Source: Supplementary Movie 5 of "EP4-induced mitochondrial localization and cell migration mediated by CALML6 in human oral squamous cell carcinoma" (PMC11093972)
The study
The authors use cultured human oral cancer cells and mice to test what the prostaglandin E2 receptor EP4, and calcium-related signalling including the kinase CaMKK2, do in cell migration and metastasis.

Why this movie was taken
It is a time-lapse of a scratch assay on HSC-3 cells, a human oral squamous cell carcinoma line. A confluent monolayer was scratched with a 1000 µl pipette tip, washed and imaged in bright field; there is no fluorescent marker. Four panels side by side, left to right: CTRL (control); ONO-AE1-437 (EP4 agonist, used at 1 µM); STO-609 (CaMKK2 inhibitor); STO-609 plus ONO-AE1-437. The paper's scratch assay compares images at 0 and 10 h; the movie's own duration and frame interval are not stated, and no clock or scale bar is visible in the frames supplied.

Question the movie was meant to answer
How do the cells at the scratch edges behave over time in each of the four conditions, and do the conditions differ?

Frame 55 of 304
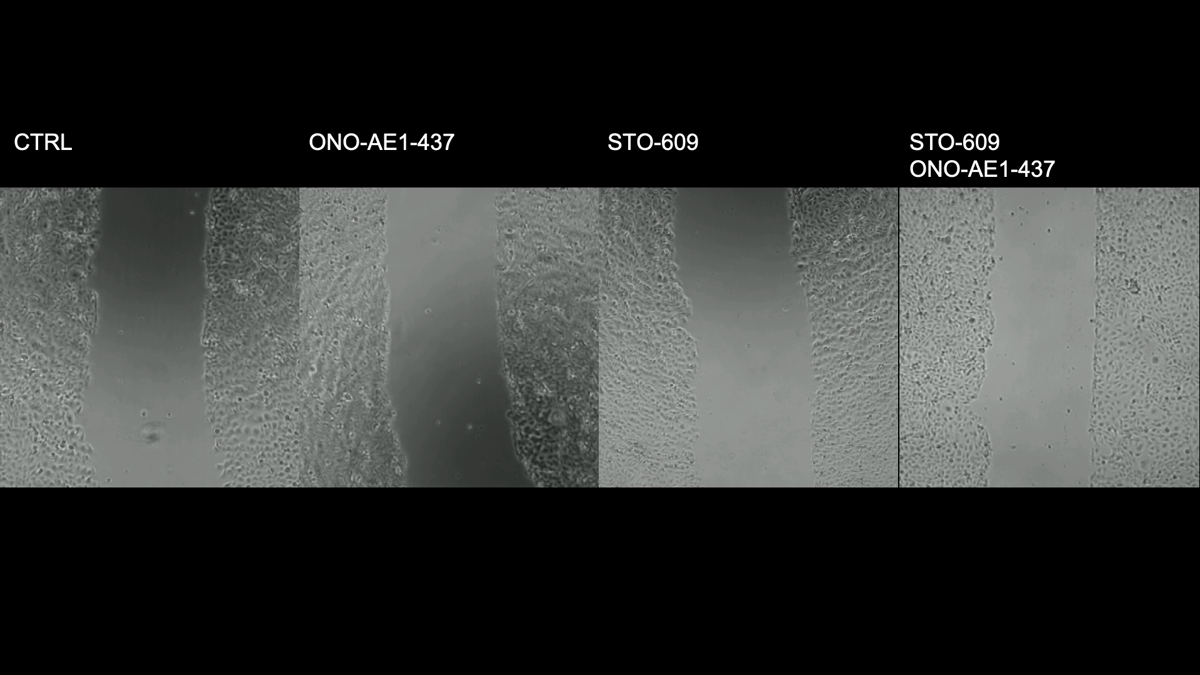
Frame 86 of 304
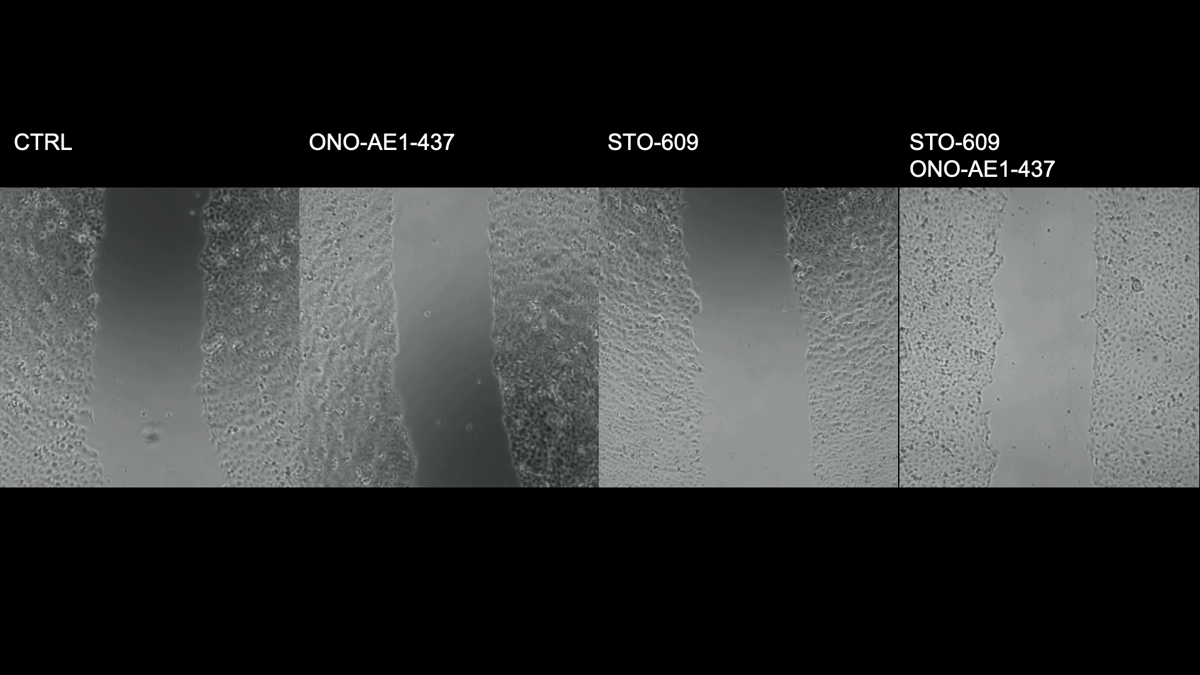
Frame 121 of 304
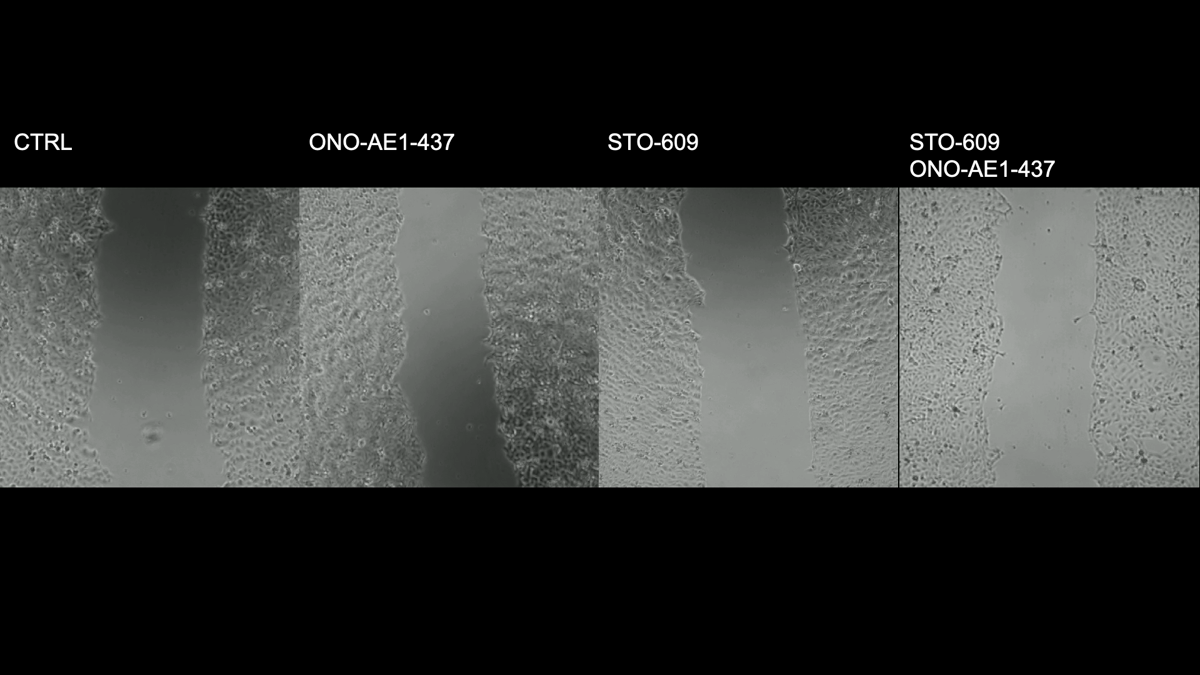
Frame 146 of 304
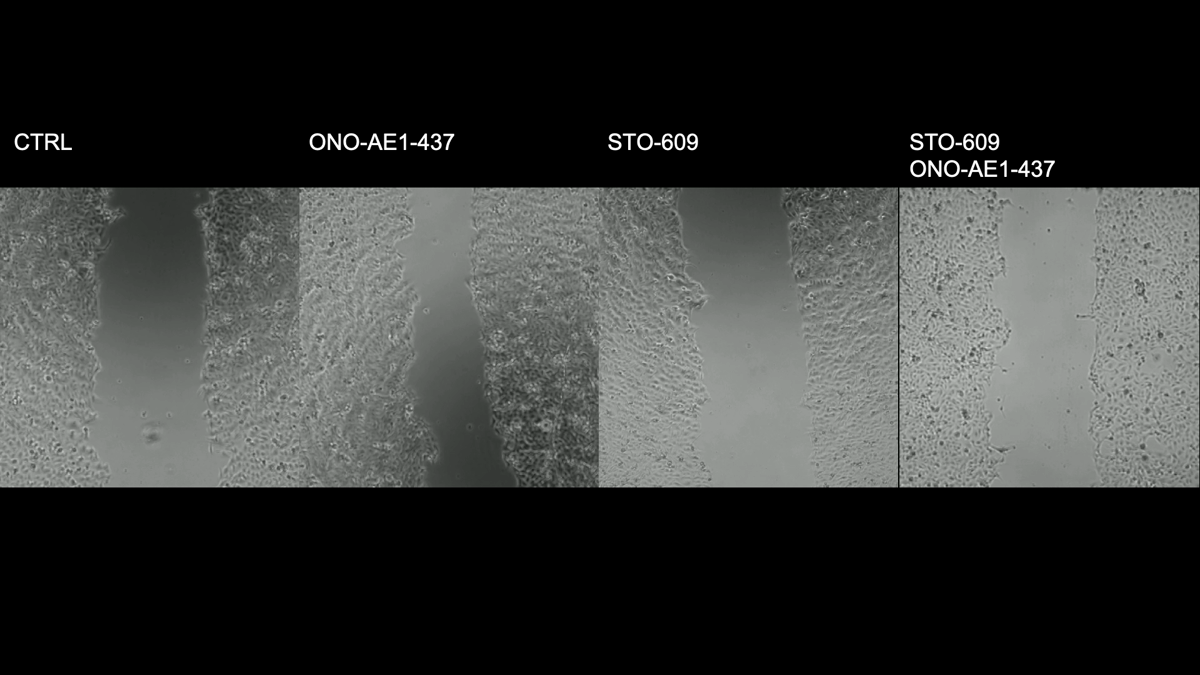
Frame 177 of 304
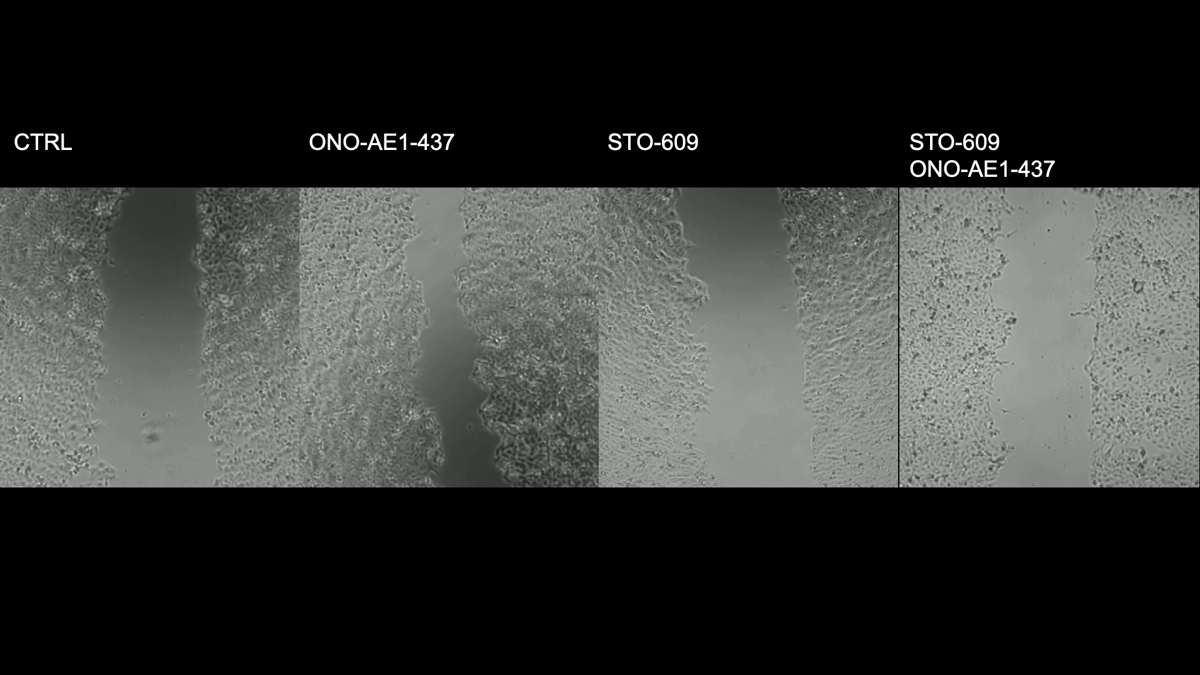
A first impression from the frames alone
EP4 agonist carries the sheet through a pause that the other three sheets share. Frames: after a similar first advance in all conditions, control, STO-609 and combined-treatment gaps barely narrow around frames 86-121, while both agonist margins keep moving past nearly stationary specks. Knowledge: EP4 can raise cAMP, and the study links it to calcium signalling. Inference: the agonist effect looks less like a uniform speed-up from time zero and more like prevention of a stall between early spreading and sustained migration. STO-609 restores the stall. That would place EP4-CaMKK2 at a maintenance step such as adhesion turnover, polarity or energy supply through AMPK. One field per condition, so this is a hypothesis.

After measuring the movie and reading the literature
One movie's wound pause is not general
In this movie three of four cell sheets nearly stop advancing for a few images while the drug-treated sheet only slows, but none of the control sheets in four other movies nearly stops, so the idea that the drug works by preventing a pause has little support.

Limits first. There is one field per condition, no verified clock, and no second STO-609 field, so cause and mechanism are untested.

What is seen. The 304 frames hold 15 distinct images, and frames 1-54 are all the starting point with a brightness step at frame 40. Matching Fig. 5B's 10 h gaps by eye, with the authors' statement that closure was measured hourly, suggests about one image per hour (inference).

The reader's pattern is there. After a first advance of 9-15 px, control, STO-609 and STO-609+agonist close by only 1.0-1.3 px per interval over intervals 3-6, while the agonist sheet closes by 6.5 px. Drift in the three slow panels is 0.1 px or less then. The agonist sheet is not spared: it drops from about 11 to about 5 px before recovering to 8-9.

Why the interpretation is not supported. Controls nearly stop in 0 of 4 other scratch movies; they close at 3.7-5.7 px over the same intervals. Only one of those four is untreated HSC-3; three are shRNA control lines. Agonist or EP4-overexpressing sheets dip and recover clearly in 2 of these 4 movies, mildly in one and not in one, and in Movie 1 the agonist sheet is briefly slower than its control (3.9 against 6.2 px). In this movie the agonist's advantage is 5.4 px during the pause and 5.1 px after it, so added speed on a shared slowdown fits as well as a prevented stall. The CaMKK2-knockdown field closes faster than its control, not slower.

What speaks for the reader. The agonist has no advantage in interval 1 and a large one in interval 2, so the effect here is not uniform from time zero. Relative to later speed, control slows more than agonist (0.34 against 0.79). A transwell time course in Supplementary Fig. 3A shows control flattening mildly at 5-8 h while agonist rises.

Best account. Fast early advance, then a slowdown that differs between fields, is ordinary: 13 of 16 HSC-3-derived panels close fastest in the first two intervals. The nearest opened paper describes early deceleration in A549, HT1080 and HaCaT; another describes spreading followed by slower migration. A shared disturbance of all wells cannot be excluded. What is left as new is one control field that nearly stops and restarts.

Source paper. It reports the agonist effect and its block at 10 h only. The two STO-609 panels appear to carry exchanged labels in the movie and Fig. 5B (low resolution), so the two should not be interpreted separately without raw files.

Open lead. EP4 activation may add speed later; 2 of 5 pairs favour this and 3 do not.

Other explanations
1. Agonist prevents a CaMKK2-dependent stall (first reader), about 8%. For: this field, intervals 2-6. Against: control stall in 0 of 4 other movies; STO-609 alone is as fast as agonist-like in interval 2 (8.4 px); shCaMKK2 closes at 9.2 px over intervals 3-6, faster than its shCTRL at 5.7 (1 field each). Needed and not run: replicate fields, agonist washout, AMPK reporter.
2. EP4 activation gives a gain that grows later, about 15%. For: HSC-3+agonist goes from 3.9 to about 11.9 px while its control falls; shCTRL+agonist in the CALML6 movie goes from 4.2 to 7.3 while its control does not rise. Against: not specific in 3 of 5 pairs - here and in the EP4-overexpression movie the control also rises (ratios 0.34 and 0.85), and in the CaMKK2 movie there is no late gain. Narrowing gaps could also speed fronts up; not tested.
3. A common disturbance (temperature, medium, CO2) slowed all four wells, about 12%. For: all four panels slow at about the same time. The rebuttal says their microscopes lack a stage heater and CO2 supply, in an answer about high-magnification imaging. Against: no record for this run. Cannot be separated from the best account.
4. Playback or drift artefact, under 5%. Held frames exist, but the near-stop survives on distinct images and drift is 0.1 px or less in the three panels.

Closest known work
Nearest: PMC7991799 (opened, passages). Ten cell lines imaged every 10 min; in A549, HT1080 and HaCaT closure slows for several hours after scratching, and closure is linear about 5-12 h. Same: fast start, then deceleration. Differs: no HSC-3, no EP4, and no stop-then-restart in the passages read. Left as new: only that one HSC-3 control field nearly stops and restarts.
PMC3167843 (opened, passages). Retraction, spreading, then migration at a reduced, density-dependent rate. Same: two-stage advance. Differs: microfluidic system, other cells.
PMC12859506 (opened, passages). EP4 raises HSC-3 migration through IL-6. Same: agonist effect. Differs: scratch images at 0 and 10 h only.
PMC11093972 (source, opened): endpoint effect and a transwell time course.
Other hits were seen as abstracts only. No paper on EP4 rescue of a wound pause turned up in a limited search.

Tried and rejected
Held or spliced frames: 15 distinct images found and used. Drift: small in three panels after interval 1, not measurable in the agonist panel. Same segmentation on four other scratch movies; it recovers the visible agonist effect in 4 of 5 pairs, and not clearly in the CaMKK2 movie. A purely multiplicative speed-up is rejected here, since control is near zero at intervals 4-5 while agonist closes 5-7 px. Segmentation faults: debris notches in the CALML6-movie agonist panels and in the HSC-3 control top right (SE 1.8 px at interval 2); gap loss after closure. Fibroblast panels were measured but not used because outlines were poor. Only one segmentation method was run.

